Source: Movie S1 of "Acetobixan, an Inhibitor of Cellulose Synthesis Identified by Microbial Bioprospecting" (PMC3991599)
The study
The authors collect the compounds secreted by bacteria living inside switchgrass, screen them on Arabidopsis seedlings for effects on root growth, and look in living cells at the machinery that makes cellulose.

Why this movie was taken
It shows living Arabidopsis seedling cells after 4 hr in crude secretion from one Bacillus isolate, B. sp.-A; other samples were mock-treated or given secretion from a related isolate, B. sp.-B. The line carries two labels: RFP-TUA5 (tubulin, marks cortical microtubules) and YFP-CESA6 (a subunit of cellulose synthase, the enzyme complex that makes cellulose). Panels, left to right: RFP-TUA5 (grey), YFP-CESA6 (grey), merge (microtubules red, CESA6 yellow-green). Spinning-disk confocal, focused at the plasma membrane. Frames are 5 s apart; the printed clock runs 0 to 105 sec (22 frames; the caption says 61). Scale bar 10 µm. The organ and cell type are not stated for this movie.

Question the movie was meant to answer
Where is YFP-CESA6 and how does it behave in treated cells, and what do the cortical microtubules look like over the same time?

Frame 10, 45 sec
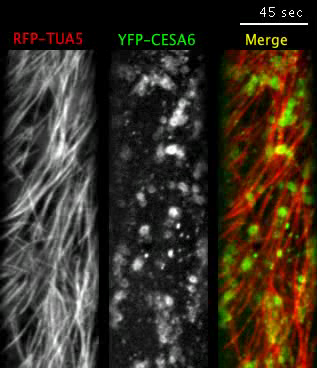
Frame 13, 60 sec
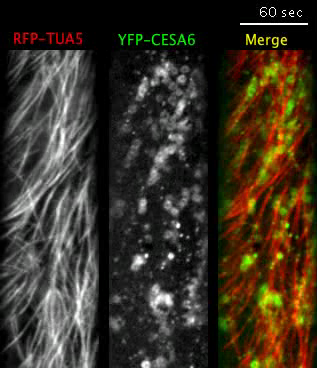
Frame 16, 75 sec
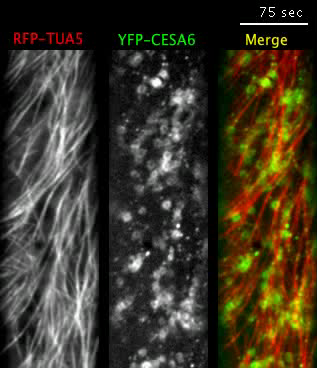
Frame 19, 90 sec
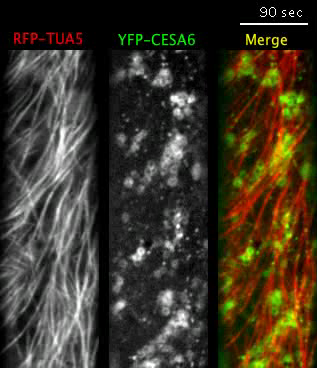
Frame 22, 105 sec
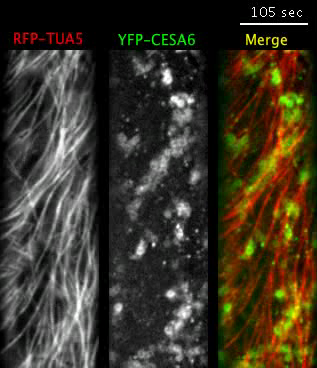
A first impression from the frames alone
Golgi file out twice from the same site along the same oblique route. Seen: the bright CESA6 cluster present from 0 to 50 sec lies at the place where RFP-TUA5 bundles converge. It spreads into an oblique file at 55 to 65 sec. After dispersal and regrouping near the same place, a second file extends along nearly the same line at 90 to 105 sec. Both run parallel to the prominent bundle that leaves the convergence. Notes treat the files as separate events; the repeated address and path suggest a lasting hub and track. Inference: a stable actin cable co-aligned with the microtubule bundle may carry the stacks, or the bundle may act as a pause site. Two repeats in one cell could still be coincidence.

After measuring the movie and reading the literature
Golgi bodies twice line up in one lane
In one treated plant cell, bodies carrying cellulose synthase (probably Golgi) line up twice along the same slanted lane within two minutes, with a looser crowd still in the lane between, and the movie cannot show whether microtubules, unseen actin or the cell's shape is the reason.

What cannot be tested here comes first: actin is unlabelled, no cytoskeletal drug was used, and there is one cell, one lane and 105 s. Cause is therefore inference throughout.

The treated cell has lost most membrane cellulose synthase and shows ring-shaped bodies that look like Golgi stacks. The first reader saw a file of them go out twice from a microtubule convergence along the same oblique route.

Two files in one lane are real. A cluster at the convergence stretches into a file at 60-70 s, and a longer file lies on nearly the same line at 95-105 s. Both lie close to the bundle's angle. Between them the file truly loosens: lane-to-flank contrast is 2.68, 1.41, then 2.90 at frames 14, 18 and 22. The hub empties and refills. Such reuse is uncommon in this cell but not unique: 10 of 2,772 overlapping test lanes, at about five places.

Two separate departures are not shown. The route stays at least half filled in 10 of 10 frames from 60 s on, although at a strict threshold near filling falls from 0.75 to 0.33. The first file barely entered the far segment, which the second filled. Flow shows no net outward direction in 21 of 21 frame pairs. That method recovers rigid shifts, but independent stacks could escape it. Some stacks in the second file seem to join from the side (by eye).

The microtubule link is weak. Red brightens when yellow bodies arrive, even where microtubules are dim, as crosstalk or shared focus would do. With moderate correction a correlation between occupancy and microtubule-rich regions remains above shifted maps; with strong, probably excessive, correction it does not. Files are no better aligned with local microtubules than with shifted maps, so being parallel to this bundle says little. Cell curvature or cytoplasm thickness could explain the rest and is untested.

In S2, 32 of 58 frames viewed show single short files but no clear repeat, and 0 of 16 windows reach the S1 peak. Dense membrane signal makes this a poor control. The source paper pictures the hub and lane in Fig 1C, but the passages read do not describe them.

The nearest paper opened, PMC10656550, already shows CESA-carrying Golgi moving on actin and engaging microtubules. A review reports pausing at microtubules whose frequency does not depend on intact microtubules. Only this instance is new. The likeliest reading is ordinary Golgi streaming in a lane that stayed in use.

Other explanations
1. Microtubule bundle as guide or pause site (about 15% as main cause).
FOR: YFP occupancy correlates with RFP intensity, r 0.465 (shift-null maximum 0.191); after crosstalk subtraction 0.337 (k=0.2) and 0.264 (k=0.3), null maximum 0.195; using only each pixel's five dimmest-YFP frames, 0.389, null maximum 0.165.
AGAINST: at k=0.4 the r is 0.187, inside the null range (but residual coupling is then -0.46, i.e. over-subtracted); elongated YFP objects are no better aligned with local microtubules (median 19 deg, n=122 frame-objects) than with shifted maps (mean 16 deg), only better than the mirror map (44 deg). S2 gives a similar correlation (0.391), with membrane CESA contributing.
2. Crosstalk or shared focus inflating the yellow hub: a real partial cause. Residual RFP follows YFP (r 0.43, null 0.03); +18 RFP units when YFP rises >40, even in the microtubule-dark quartile. It cannot create the YFP files.
3. Cell curvature, focal plane or cytoplasm thickness favouring one strip for both labels (about 10% as sole cause): not tested.
4. Coincidence (about 5%): two events in one cell, picked after viewing; not excluded.

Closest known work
Nearest: PMC10656550 (opened): Golgi carrying CesA/STELLO move along actin, engage cortical microtubules and leave SmaCCs; notes pausing Golgi. Same organelle and cytoskeletons, with triple label; the parts read contain no repeated multi-stack file.
PMC8745698 (opened): CSC-Golgi distribution needs actin, myosin XI transport; cites Crowell 2009 on Golgi pausing on microtubules (title only, not opened).
PMC3402901 (opened): review of stop-and-go Golgi and pausing at microtubules; it cites Hamada 2012 that pause frequency is unchanged by microtubule depolymerization, which counts against the microtubule part.
PMC3953408 (opened): many mitochondria share actin-bundle tracks in root hairs.
Left as new: only the instance, two files in one lane next to a microtubule convergence in one cell.

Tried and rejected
Orientation test: no better than shifted maps. Flow test: no outward direction; validated only on rigid synthetic shifts. Raw YFP/RFP correlation rejected as sole evidence after crosstalk was found. 'Lane never empties' was tested at four thresholds and narrowed. My earlier wording that the far end 'clears and refills' was too strong, since file 1 filled it only 0.3. First scale-bar reading was wrong, redone. Drift and duplicate frames excluded.

